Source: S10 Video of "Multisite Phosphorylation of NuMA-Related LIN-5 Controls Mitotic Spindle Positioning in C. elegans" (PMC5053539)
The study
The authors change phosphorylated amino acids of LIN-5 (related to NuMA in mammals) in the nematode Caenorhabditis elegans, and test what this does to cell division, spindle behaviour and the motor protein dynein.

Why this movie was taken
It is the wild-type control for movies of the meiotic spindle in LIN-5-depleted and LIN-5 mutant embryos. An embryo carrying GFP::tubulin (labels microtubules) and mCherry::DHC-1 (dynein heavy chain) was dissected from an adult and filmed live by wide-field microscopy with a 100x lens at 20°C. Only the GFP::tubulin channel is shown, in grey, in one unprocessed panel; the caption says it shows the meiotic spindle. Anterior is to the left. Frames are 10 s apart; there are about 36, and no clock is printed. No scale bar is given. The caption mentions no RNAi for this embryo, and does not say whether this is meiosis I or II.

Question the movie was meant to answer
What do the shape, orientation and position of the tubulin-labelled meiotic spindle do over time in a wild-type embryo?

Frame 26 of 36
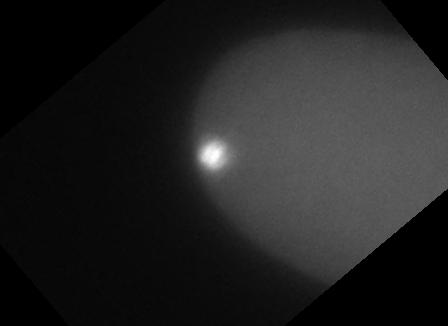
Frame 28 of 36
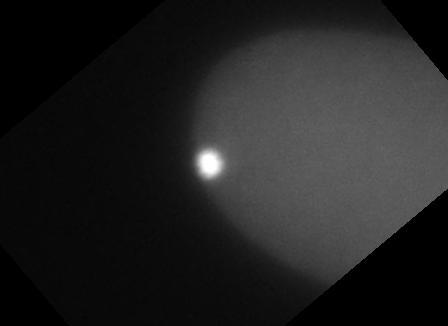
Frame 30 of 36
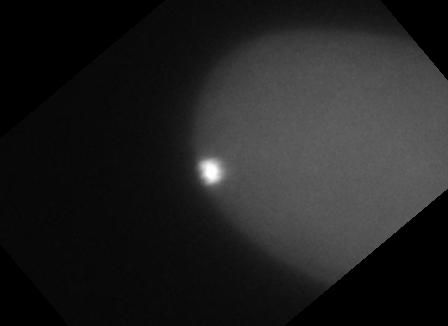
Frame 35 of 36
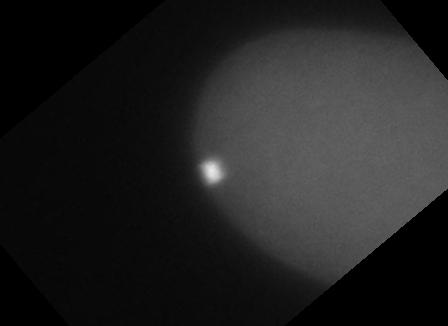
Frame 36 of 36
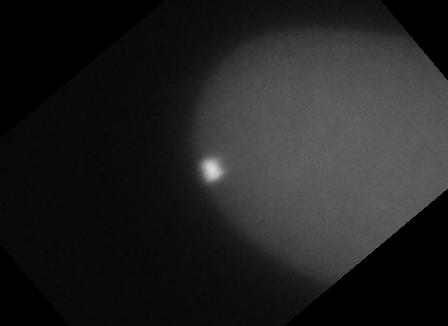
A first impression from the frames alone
Rotation comes with a directed slide of about one spindle diameter along the cortex, after which the spindle nearly stops moving. Seen: until about frame 24 the spindle wanders back and forth along the cortex within a limited range. From frames 25 to 30 it travels one way by roughly its own (shrunken) diameter, farther than the earlier wander, while the egg outline stays nearly still. In frames 30-36 it barely moves. From the notes, not visible in this channel: the dynein-marked poles turn between frames 24 and 30. Inference: rotation and slide may share one cause, such as an off-centre dynein pull at one pole that makes the spindle roll along the surface until that pole is captured. The later stillness would then report firm anchoring of the cortical pole. Cytoplasmic streaming or a cortical flow could also carry the spindle.

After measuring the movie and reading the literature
Meiotic spindle slides along cortex while turning
In the one normal worm egg filmed here, the meiotic spindle tips one dynein-rich end toward the egg surface, then shifts about one shrunken spindle-width along the surface toward that same side and nearly stops; what drives the shift was not tested.

The slide is real in the one wild-type embryo available (1 of 1). Its cause is untested: the paper has no second wild-type meiotic movie, and the images contain no usable flow tracer.

For 24 frames the spindle wanders along the anterior cortex within 10-13 px. It then moves one way by about 23 px in frames 25-30, close to its own shrinking diameter of 29 to 22 px, and afterwards hardly moves (SD 0.8 px). Three thresholds agree, and the egg shifts by only 1-2 px. Single steps are no larger than before; what is new is that they keep one direction and pass every earlier position.

The dynein movies show what accompanies it. Two caps form at frames 22-24 as the spindle rounds up. The lower cap turns toward the cortex, and the spindle slides to that side. The axis swings 26-35 degrees before any slide that way, and about 15 of the 23 px come in frames 27-30. 'Tip first, then follow' fits the known pulling of one pole to the cortex by dynein. One match of direction is weak evidence, and from frame 27 the brighter cap is the inner one, which a simple stronger cortical pull would not predict. Rolling is unsettled: predicted and observed distance agree at frame 28 (12.6 px), but the spindle moves later than it turns, and after frame 28 the axis is too faint to test. The spindle also ends on a slope whose normal differs by about 21 degrees, which helps make it more perpendicular.

The three comparison embryos show no equal slide (0 of 3), but they do move. The LIN-5-depleted spindle shifts about 7 px and partly returns. T168A,T181A shifts about 10 px sideways and 20 px toward the cortex, then 9 px more. T168D,T181D wanders about 11 px. So LIN-5 is not needed for all movement, and one embryo per genotype cannot show that it is needed for the rest. Flow or a last excursion of the wander remain possible, and so does polar-body confinement as the reason it stops.

The source paper reports rotation and dynein accumulation in 10 of 11 controls, with stills in Fig 7B but no trajectory. The nearest paper opened, PMC10775986, describes dynein-dependent movement of one pole to the cortex. The primary studies likeliest to describe a slide could not be opened. What remains is a single-embryo measurement of a known process, with the tilt-then-slide order as a testable addition.

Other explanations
1. Cytoplasmic or cortical flow carries the spindle (about 0.25). For: wander up to 13 px before dynein caps form; shifts remain without functional LIN-5. Against: only the direction match and the timing. Texture correlation gave zero-shift or noise peaks (mostly 0.1-0.46), while the same method followed the spindle (0.95-0.98); no trackable tracer, so this excludes nothing.
2. Chance: a last excursion of the wander, then stopped by anchoring (about 0.2). For: ordinary step sizes, n=1, start from an opposite excursion. Against: net distance about twice the earlier full range.
3. Drift, focus or shrinkage artefact (below 0.05): outline drift 1-2 px, threshold-independent; focus was judged only from the steady outline.
4. Stillness without anchoring, such as streaming ending or confinement by a forming polar body: not separable here.

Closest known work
Nearest opened: PMC10775986, which states spindle shortening, then rotation as shortening continues, and dynein-dependent movement of one spindle pole to the cortex. Same process; passages read give no displacement along the cortex. Left as new: the measured one-diameter slide and its order after the start of tilting, in one embryo.
PMC5053539 (opened): same embryo and rotation, no slide measurement.
PMC13692239 (opened): dynein recruited to cortex and poles, rotation; in kinesin-depleted embryos dynein moves the spindle to the cortex.
PMC8448345 (opened): mouse rotation by RhoA/Cdc42, no match for slide words. PMC11364988 (opened): DLGR-1 at the membrane in anaphase, nothing on slide in the passages.
Not readable: Crowder 2015 PMC4551317, Vargas 2019 PMC6826043, Ellefson and McNally 2011 PMC3216336. Ellefson and McNally 2009 not tried. These are the likeliest to report a slide, so absence from print is not established.

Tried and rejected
Egg drift; threshold and saturation effect; arc-length tracking as main measure, unstable near the curved tip: the S16 jump of about 26 px in arc at frames 14-16 is mainly shape change and projection; tubulin shape for orientation, nearly round in frames 24-28. Inconclusive rather than rejected: no-slip rolling, cytoplasmic flow by texture correlation.

